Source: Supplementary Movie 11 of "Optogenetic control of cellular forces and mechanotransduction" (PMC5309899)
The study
The authors build light-controlled tools in cultured MDCK (dog kidney epithelial) cells that move the catalytic domain of a RhoA activator (optoGEF-RhoA, fused to CRY2-mCherry) to a chosen place in the cell, and test what this does to cell forces and to signalling that responds to force.

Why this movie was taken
It belongs to the tests on the transcriptional regulator YAP. Cells express optoGEF-RhoA, mito-CIBN-GFP (a light-dependent anchor on mitochondria, designed to sequester the activator there and lower contractility) and iRFP-YAP. Only the iRFP-YAP signal is shown, in grey; brighter means more YAP. Left: the cells, with a zoom inset of the white square, meant to show the nucleus of one cell. Right: nuclear YAP over time, normalised to the first time point; the whole curve is drawn throughout and a black dot marks the current time. A blue disc appears when activating light is on. Protocol: 60 min of blue pulses (one per 60 s), 60 min without, then both repeated. Printed clock 1 to 240 min, about 1 min per frame. Scale bar 20 µm.

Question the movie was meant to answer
Does the amount of YAP in the nucleus change when the activating light is switched on and off, and if so how and how fast?

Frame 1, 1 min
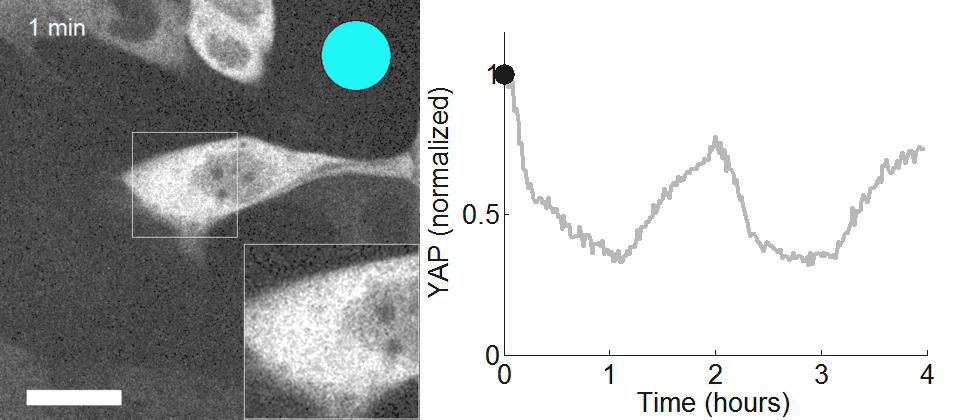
YAP is a transcriptional co-activator that shuttles continuously between cytoplasm and nucleus. In many adherent cells, RhoA drives actin assembly and myosin II contraction; the resulting tension favours nuclear YAP, partly by limiting the LATS phosphorylation that retains YAP in the cytoplasm and probably by easing its import through nuclear pores. Here the RhoA activator is fused to CRY2. Blue light makes CRY2 bind CIBN on mitochondria, which should pull the activator away from RhoA at the cell cortex and relax the cell. In darkness CRY2 lets go within minutes, so the pulses must repeat to hold it there. The test is whether nuclear YAP follows this switch.

The light has just come on, so this is essentially the baseline. The central MDCK cell is elongated, with a long process reaching toward a neighbour. Its nucleus holds substantial YAP but less than the surrounding cytoplasm, and small darker spots, probably nucleoli, largely exclude it. A neighbouring cell shows a more sharply depleted nucleus, so the starting balance varies between cells. The value of 1 is therefore this measurement's own reference, not a sign of strong nuclear enrichment. The inset takes in mostly cytoplasm and only part of the nucleus. Activator position and force are not visible here.

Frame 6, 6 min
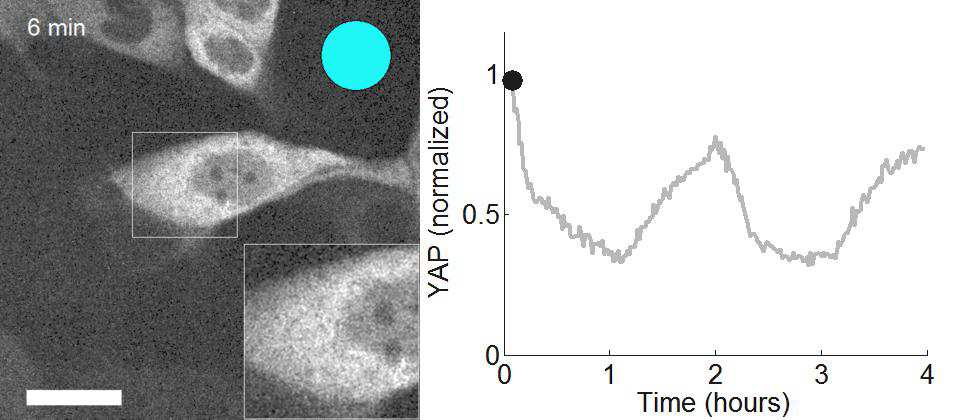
Nuclear YAP has barely responded yet: over the first five minutes of pulses the measurement stays at about 0.95-1, a dip no larger than its scatter, and the nucleus keeps its YAP and its darker, nucleolus-like spots. CRY2 binds CIBN within seconds in other work, so the delay probably lies downstream, while active RhoA is switched off, myosin is dephosphorylated, tension falls and YAP's import-export balance shifts.

Cell shape seems to move first. The central cell's free end reaches slightly farther out, its lower margin rounds, and a faint, thin skirt appears around that end. A neighbour also puts out a faint extension. This fits spreading as RhoA-driven contraction weakens, perhaps with more Rac-driven protrusion, although ordinary motility could look the same.

The cytoplasm dims while the nucleus hardly changes, the opposite of what YAP export would do. Thinning of the spreading cell could explain it, as could bleaching or a focus shift.

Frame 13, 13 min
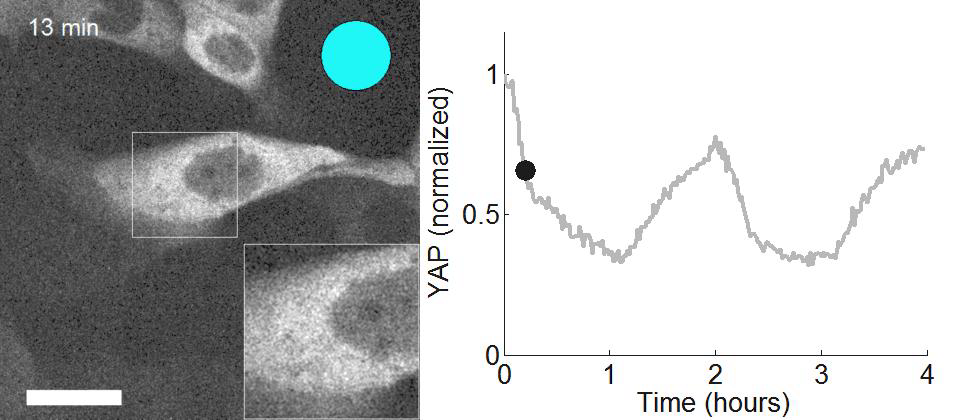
YAP is now leaving the nucleus on balance: after the initial lag of about five minutes, the measurement falls from about 0.98 to 0.66 in seven minutes. The central cell's nucleus darkens by roughly a third while the cytoplasm beside it dims by less than a tenth, and the nuclear edge sharpens. The nucleolus-like spots fade into the nucleoplasm, as expected when the YAP around them drops. Bleaching or thinning alone should dim both compartments alike, so redistribution explains this better and no YAP degradation is needed. In fibroblasts YAP1 crosses the envelope at 0.01-0.05 per second (PMC6035388), fast enough to rebalance within a couple of minutes, so a seven-minute fall probably follows the pace of the upstream loss of tension. There, actomyosin holds YAP in the nucleus mainly by suppressing export of its phosphorylated form; slower import could also contribute, and the movie cannot separate these.

The cell keeps spreading: its free end flattens into a broad, faint sheet reaching well beyond the old tip, and the nucleus shifts about 2 µm that way. This strengthens the case for relaxation, though force itself is not measured here.

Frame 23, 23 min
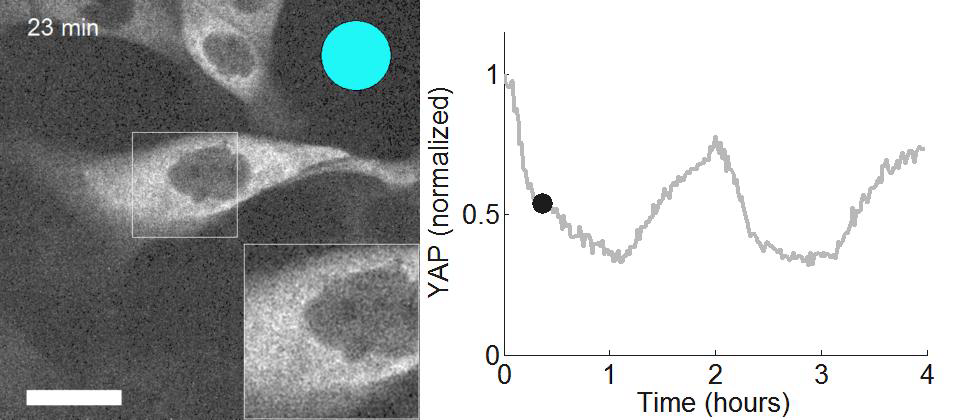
Nuclear YAP has passed from rapid loss into a slower phase: the measurement drops from 0.66 to about 0.56 within five minutes, then hovers near 0.55, while the cytoplasm stays clearly brighter than the nucleus. Import and export have probably come close to a new balance, and any further loss may depend on slower cytoskeletal remodelling or LATS signalling. YAP remaining in the nucleus fits continued shuttling, with retention shifted rather than import abolished. The neighbour above responds too: its nucleus darkens relative to its own cytoplasm by about a fifth in these ten minutes, so the loss is not peculiar to the measured cell.

The nucleus also shows a clear notch about 1 µm deep in its upper margin and a lobe on its lower margin, and moves about 3 µm toward the spreading end. In other cells, the nuclear envelope wrinkles when actomyosin tension on it falls, which could also make nuclear pores less permissive to YAP import. Uneven microtubule forces or a changed optical plane could produce similar notches. The process toward the neighbour bows as if slackening, and the neighbour above extends a blunt protrusion; both fit relaxation, without measuring it.

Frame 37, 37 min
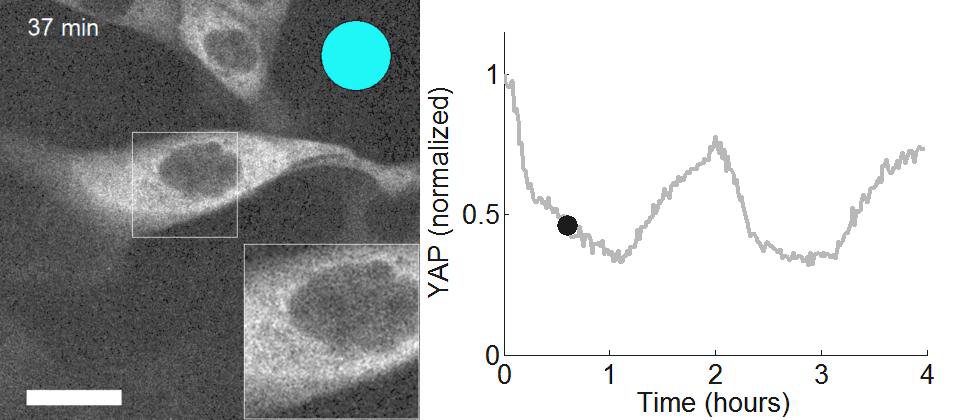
Nuclear YAP keeps draining, but about seven times more slowly than in the steep phase. The measurement holds near 0.52-0.54 until about 30 min, then slips to 0.46, so my earlier suggestion that import and export had nearly balanced was premature. A second, slower process is probably still shifting that balance, such as stress-fibre and adhesion disassembly or gradual LATS phosphorylation. The cytoplasm remains bright, which argues against bleaching as the main cause, though bleaching could contribute to so shallow a slope.

The cell body is moving into the space its free end opened: cytoplasm fills more of the spread sheet, and the nucleus follows by about 2 µm, while the process toward the neighbour stays attached and bowed. The nucleus's lower margin becomes smoother, leaving mainly the upper notch, even as YAP falls. Visible notching therefore does not track YAP loss closely, weakening the idea that envelope wrinkling drives it; spreading may be re-stretching the envelope.

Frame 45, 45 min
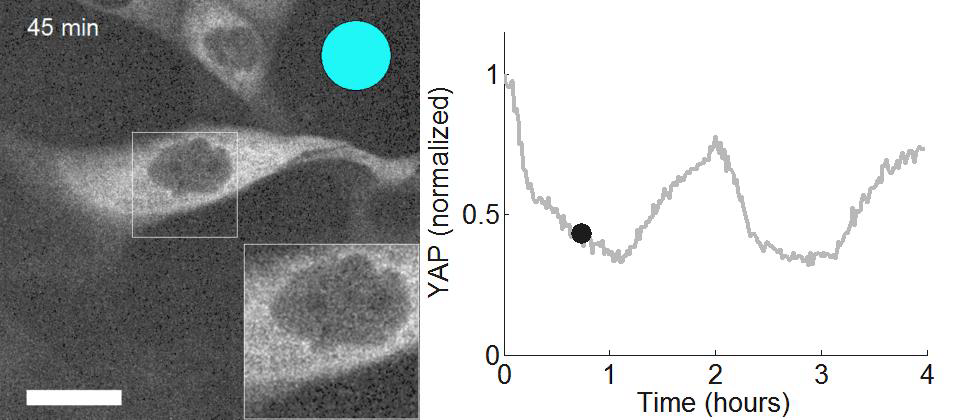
Nuclear YAP has almost stopped redistributing: the measurement goes from 0.46 to 0.43, wavering between 0.42 and 0.46, and the cytoplasm beside the nucleus dims by about as large a fraction, so the ratio of nucleus to cytoplasm hardly changes. Because the cell's whole signal does not fall over this stretch, the shared dimming fits a thinner, more spread cell better than bleaching or further export. The nucleus stays clearly darker than the cytoplasm throughout, so the repeated pulses are probably holding the activator on mitochondria and keeping YAP's import-export balance shifted toward the cytoplasm.

The clearer change is in cell position. The nucleus moves another 2 µm or so toward the spread end in eight minutes, somewhat faster than before, and thicker cytoplasm extends farther into the sheet. Lowering RhoA activity has therefore not stopped the cell body from moving; residual myosin contraction or microtubule motors such as dynein could carry the nucleus, though neither is visible here.

The lobe on the nucleus's lower-left margin stands out again beside the persisting upper notch, while YAP hardly changes. This again separates envelope shape from YAP level, and makes my suggestion of re-stretching doubtful; local pushing during nuclear movement could explain it.

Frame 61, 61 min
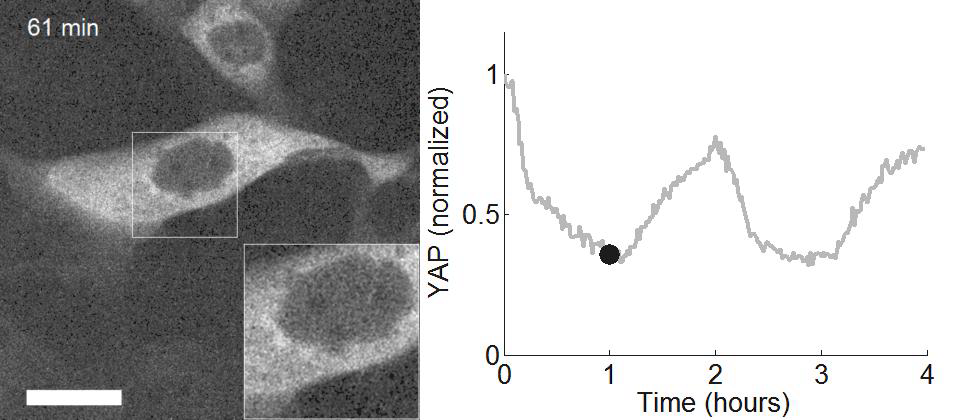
By the end of the first light hour, the repeated pulses have lowered nuclear YAP by nearly two thirds, and the blue light has just gone off. The measurement slips from 0.43 to 0.36, while the ratio of nucleus to cytoplasm falls only slightly. Export, or cytoplasmic retention, is therefore at most slightly outpacing import. The cytoplasm beside the nucleus is about a quarter dimmer than at the start, yet the signal summed over the cell has not dropped. Spreading and thinning, rather than bleaching, probably deepen the measured nuclear loss somewhat. No recovery shows yet, as expected: in a companion movie the activator takes about five minutes to leave mitochondria, and RhoA must then rebuild contraction.

The nucleus stops drifting toward the spread end and settles back by less than 1 µm. Thick cytoplasm meanwhile fills the sheet a further 4 µm or so and also swells toward the process, which thins farther along. The cell is thus extending at both ends, so opposing pulls on the nucleus may now balance, though that is a guess.

The upper notch persists at close to 1 µm, about as deep as at 23 min although YAP has fallen by a further third. Notch depth therefore does not scale with how much YAP is kept out.

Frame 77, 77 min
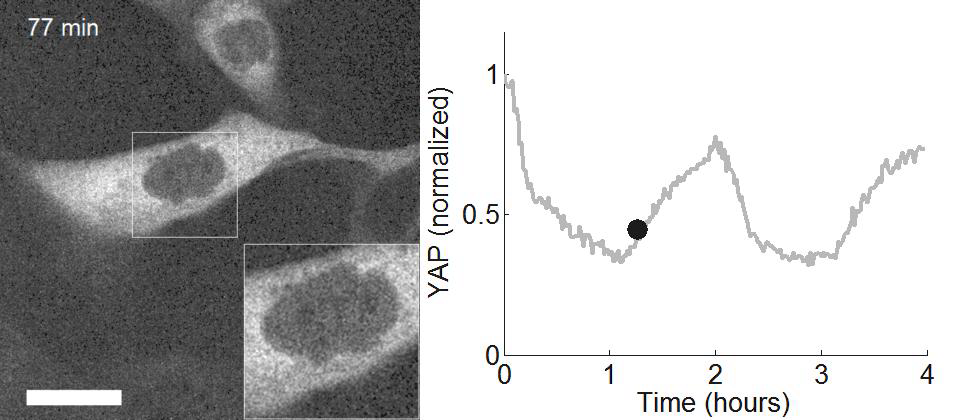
Nuclear YAP is starting to return, but only after a long delay. For 11-12 minutes after the light goes off, the measurement stays at 0.33-0.37, then climbs to 0.45 by 77 min. This lag is about twice that of the loss. Companion movies suggest how it is spent: the activator leaves mitochondria within about five minutes of the last pulses, stress fibres begin to refill about three minutes after light ends and largely return by about ten, and vinculin adhesions rebuild over ten to twenty. YAP return therefore probably waits for the actin-adhesion system rather than for CRY2 alone. The nucleus remains darker than the cytoplasm, so import has only begun to regain ground. Such a rise also confirms that bleaching or YAP destruction cannot explain most of the earlier fall.

The process toward the neighbour straightens and the margin above the spread end becomes straighter, both consistent with returning tension, though not a measure of it. The nucleus moves about 2 µm toward the spread end and the cell's lower margin, nearly all before YAP rises. Its upper notch and lower lobe persist at about 1 µm through the YAP minimum and into the return, further separating notching from YAP level.

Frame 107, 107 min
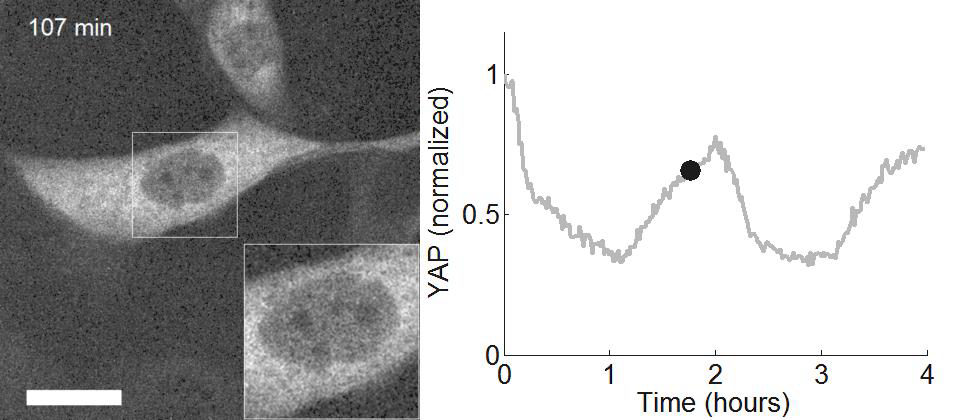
YAP is steadily re-entering the nucleus on balance, but the return is slowing. The measurement rises from 0.45 to about 0.6 over the first 15 minutes, then only to 0.66 over the next 15. Even its faster phase is about four times slower than the steep loss, so rebuilding the YAP-permissive state probably takes longer than dismantling it: the activator must be released, then RhoA must reassemble contractile actin and adhesions. Nucleolus-like spots stand out again from about 92 min as the surrounding nucleoplasm refills with YAP. The neighbour follows the same course: its nuclear signal rises by about a fifth, and its nucleus nearly matches its cytoplasm by 107 min. Because the nuclear signal itself rises, refilling explains this better than dimming of the cytoplasm alone.

The central cell does not retract; its spread area stays about constant while nuclear YAP rises by nearly half, so the return does not depend on a change in area. Cytoplasm fills its spread tip, the faint skirt gives way to a sharper margin, and the upper edge curves inward while the process straightens, as edges under tension between adhesions would. The nucleus stops drifting and keeps its upper notch and lower lobe, so its outline is a poor readout of YAP.

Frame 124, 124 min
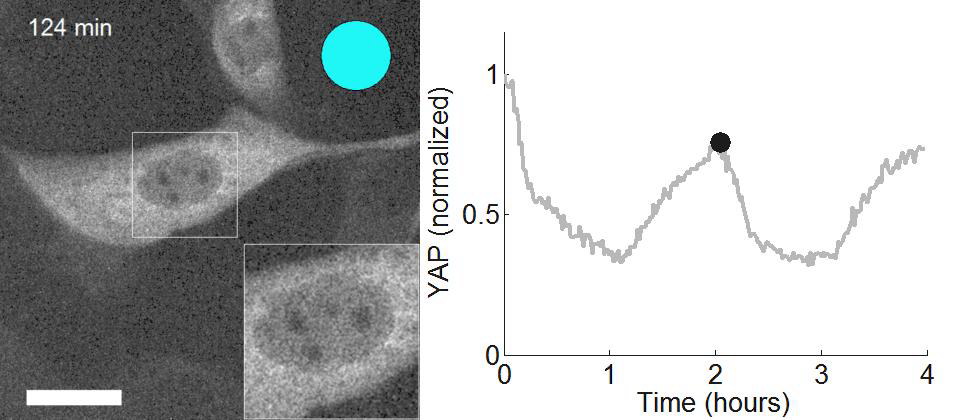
Nuclear YAP reaches its dark-period peak just as the second light phase begins. The measurement rises from 0.66 to 0.70 by 115 min and to about 0.74 by 120 min; a single reading of 0.78 at 121 min lies at the edge of the scatter. The return is thus still under way, without a clear plateau, and about three fifths of the lost nuclear signal is back. Relative to the cytoplasm, which has dimmed as the cell thinned, the nucleus has regained about four fifths of its starting ratio. The signal summed over the cell has not fallen since the start, so bleaching probably hides little. Nucleolus-like spots stand out more sharply as YAP refills the nucleoplasm around them, and the spread tip draws back by about 2 µm, consistent with renewed contraction.

A few minutes into the new pulses, nuclear YAP is still about 0.76, no lower than its scatter. The cell's lower margin already bulges by about 1 µm above a faint skirt, and the cytoplasm dims, much as after the first light onset. This suggests that relaxation and spreading again precede substantial YAP loss, although a focus change could contribute.

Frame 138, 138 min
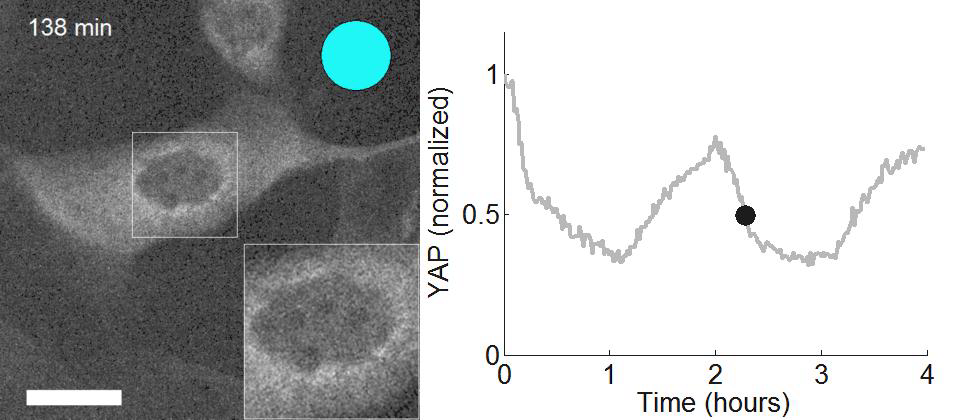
The second round of light is driving YAP out of the nucleus again, so the pathway can be reset and reused. Nuclear YAP falls from about 0.76 to 0.50, fastest near the end. This averages less than half the earlier steep rate, and the decline is already clear by about eight minutes into the pulses. The slower loss may reflect the lower starting level or an incompletely rebuilt contractile network. The nucleus darkens against a bright perinuclear rim, and its nucleolus-like spots fade as nucleoplasmic YAP drops, so retention again shifts toward the cytoplasm.

Cell spreading also returns, adding about a fifth to the visible area: the faint skirt below the spread end widens, the upper shoulder broadens toward the neighbour, and the process sags. The outer cytoplasm dims more than the perinuclear zone, which fits a thinning periphery, though a focus change could contribute. The nucleus barely moves but its projection widens by about 8%, with its notches still present. Flattening along with the spreading cell would explain this. In other work, force that flattens the nucleus favours import; here YAP leaves while the nucleus widens, so nuclear spreading alone does not keep YAP in, though a shifted optical section could mimic it.

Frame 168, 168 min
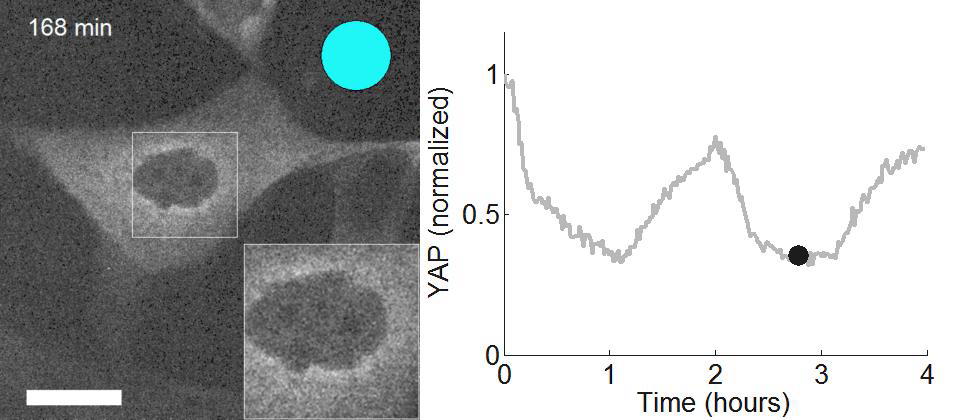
Nuclear YAP has reached a new low balance under sustained light. The measurement drops from 0.50 to 0.37 in ten minutes, then stays within about 0.34-0.40 while the cytoplasm remains brighter. This nearly matches the first light phase's floor, despite a lower start, and arrives after about 27 minutes rather than an hour. Residual RhoA activity and continued import probably set that floor, although background signal may contribute. The long, slow decline is largely missing this time. Part of that earlier decline was dimming shared with the cytoplasm as the cell first spread; slower cytoskeletal changes that never fully reversed in the dark could explain the rest.

The cell is reshaping rather than simply spreading: its lower corner extends about 5 µm and its upper shoulder narrows toward the neighbour, while its left flank draws inward by 8-10 µm. The neighbour backs away by about 6 µm, so it may help stretch their thinning contact. These edges become straight or inward-curved under light, so I was wrong to treat such edges as good evidence for returning RhoA-driven tension. The nucleus stays notched and its projection widens by a further 5-8%, so at this YAP floor it is larger in outline than at any earlier time.

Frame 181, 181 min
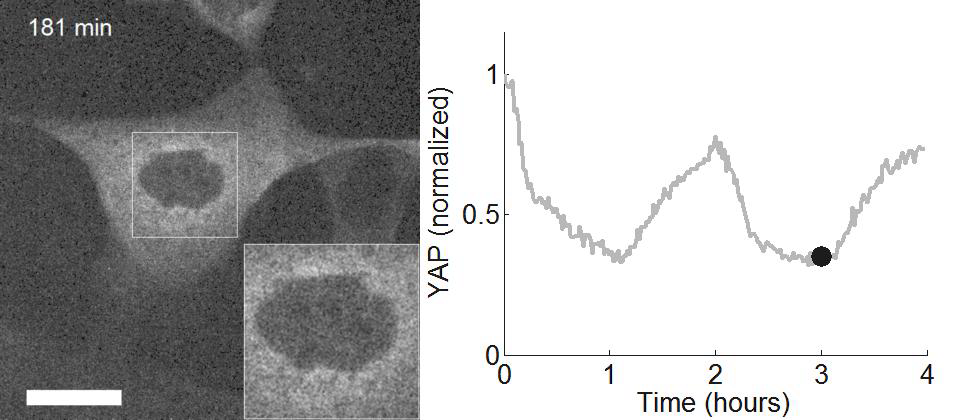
YAP's import and export stay balanced at the low level through the end of the second light hour: the measurement wavers only between about 0.32 and 0.37, while the cytoplasm remains clearly brighter than the nucleus. This strengthens the case for a true steady state, unlike the first phase, which was still drifting down when the light stopped. The pulses have only just ended, so CRY2 should still largely hold the activator on mitochondria, and no recovery is expected yet.

The cell keeps reshaping at constant nuclear YAP. Its left flank draws inward by roughly 7-9 µm beside the nucleus into a curved edge, leaving a thinner tail, while the lower corner broadens and the nucleus shifts about 1 µm away from that flank. This happens with the light still on, so retraction of one side does not require returning RhoA activity. Residual myosin contraction or local adhesion loss could do this; a dim neighbour pressing in is also possible. Shape changes this large without a YAP response suggest that outline alone does not set YAP's location. The nucleus keeps its upper notch.

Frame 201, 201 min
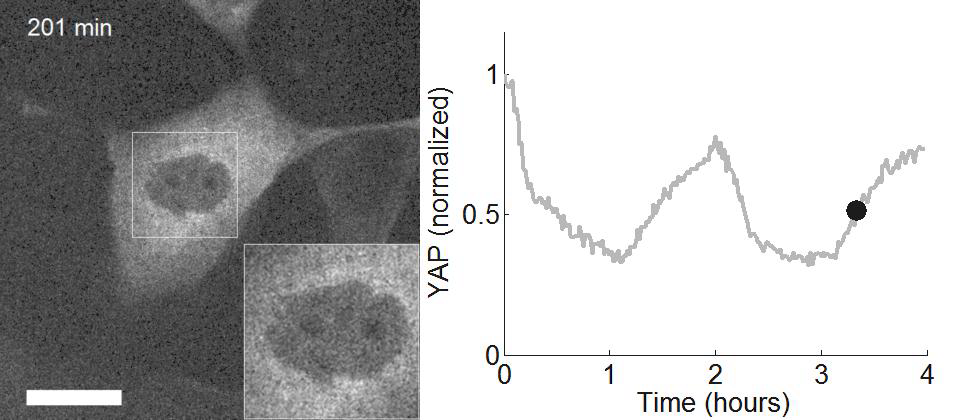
YAP is returning to the nucleus again, so the cycle also reverses a second time. After the light goes off, the measurement holds near 0.35-0.36 for about eight minutes, then climbs to 0.51 by 201 min. The lag is a few minutes shorter than last time and the climb similar or slightly faster, so this longer stay at the floor has not slowed recovery. Nucleolus-like spots stand out again as nucleoplasmic YAP rises, although the nucleus is still darker than the cytoplasm and its outline stays scalloped.

The cell's left tail thins, then lets go between about 188 and 194 min, drawing in by at least 15 µm and leaving a faint remnant. Over the same minutes the thin contact with the neighbour above fades and parts, leaving a gap of about 13 µm as the neighbour backs away. Both coincide with the start of YAP return and fit freed activator restoring RhoA-driven contraction, though the flank had swept inward mostly under light and the contact was already thinning then. The cell body brightens, probably thickening as it gathers in, which could slightly inflate the nuclear reading. Nuclear YAP rises while the cell loses spread area, so greater spreading cannot explain its return.

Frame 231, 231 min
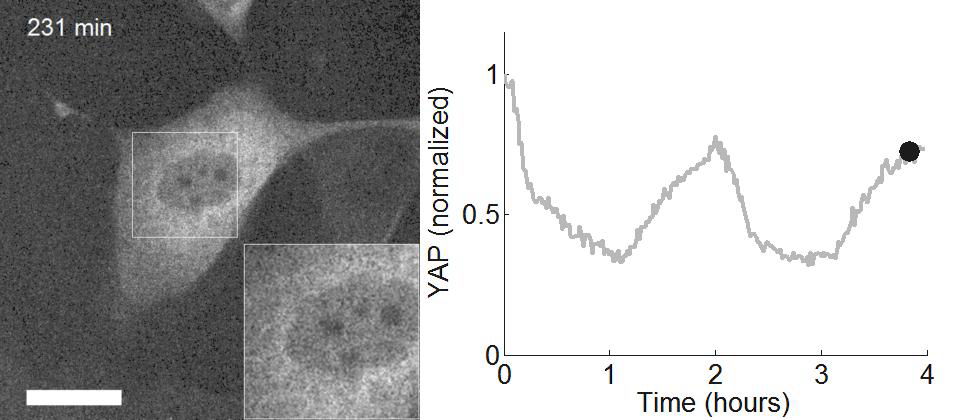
YAP keeps re-entering the nucleus in the dark, but net import is tapering off. The measurement climbs from 0.51 to 0.68 in 15 minutes, then wavers and reaches only 0.73 over the next 15. It is slightly ahead of the first recovery at this delay, so a second round of RhoA sequestration has not visibly impaired the pathway. Four nucleolus-like spots stand out as the nucleoplasm refills, yet the nucleus remains a little darker than the cytoplasm, as at baseline.

The cell gathers in only slightly more. Its upper left flank draws in by 1-3 µm until about 216 min. The detached tail remnant compacts and travels about 7 µm toward the body by 219 min, apparently along a faint thread, then stalls and slips back by less than 1 µm. This fits a retraction fibre reeled in by restored contraction and then held, though force is unmeasured. The gap to the neighbour above stays open but hardly widens.

The nucleus shifts 1-2 µm away from the retracted tail. Its scallops are still visible at 216 min, when much of the YAP has already returned, and look shallower afterwards, although the fading contrast with the cytoplasm makes the outline harder to judge. Smoothing therefore does not visibly precede YAP's return.

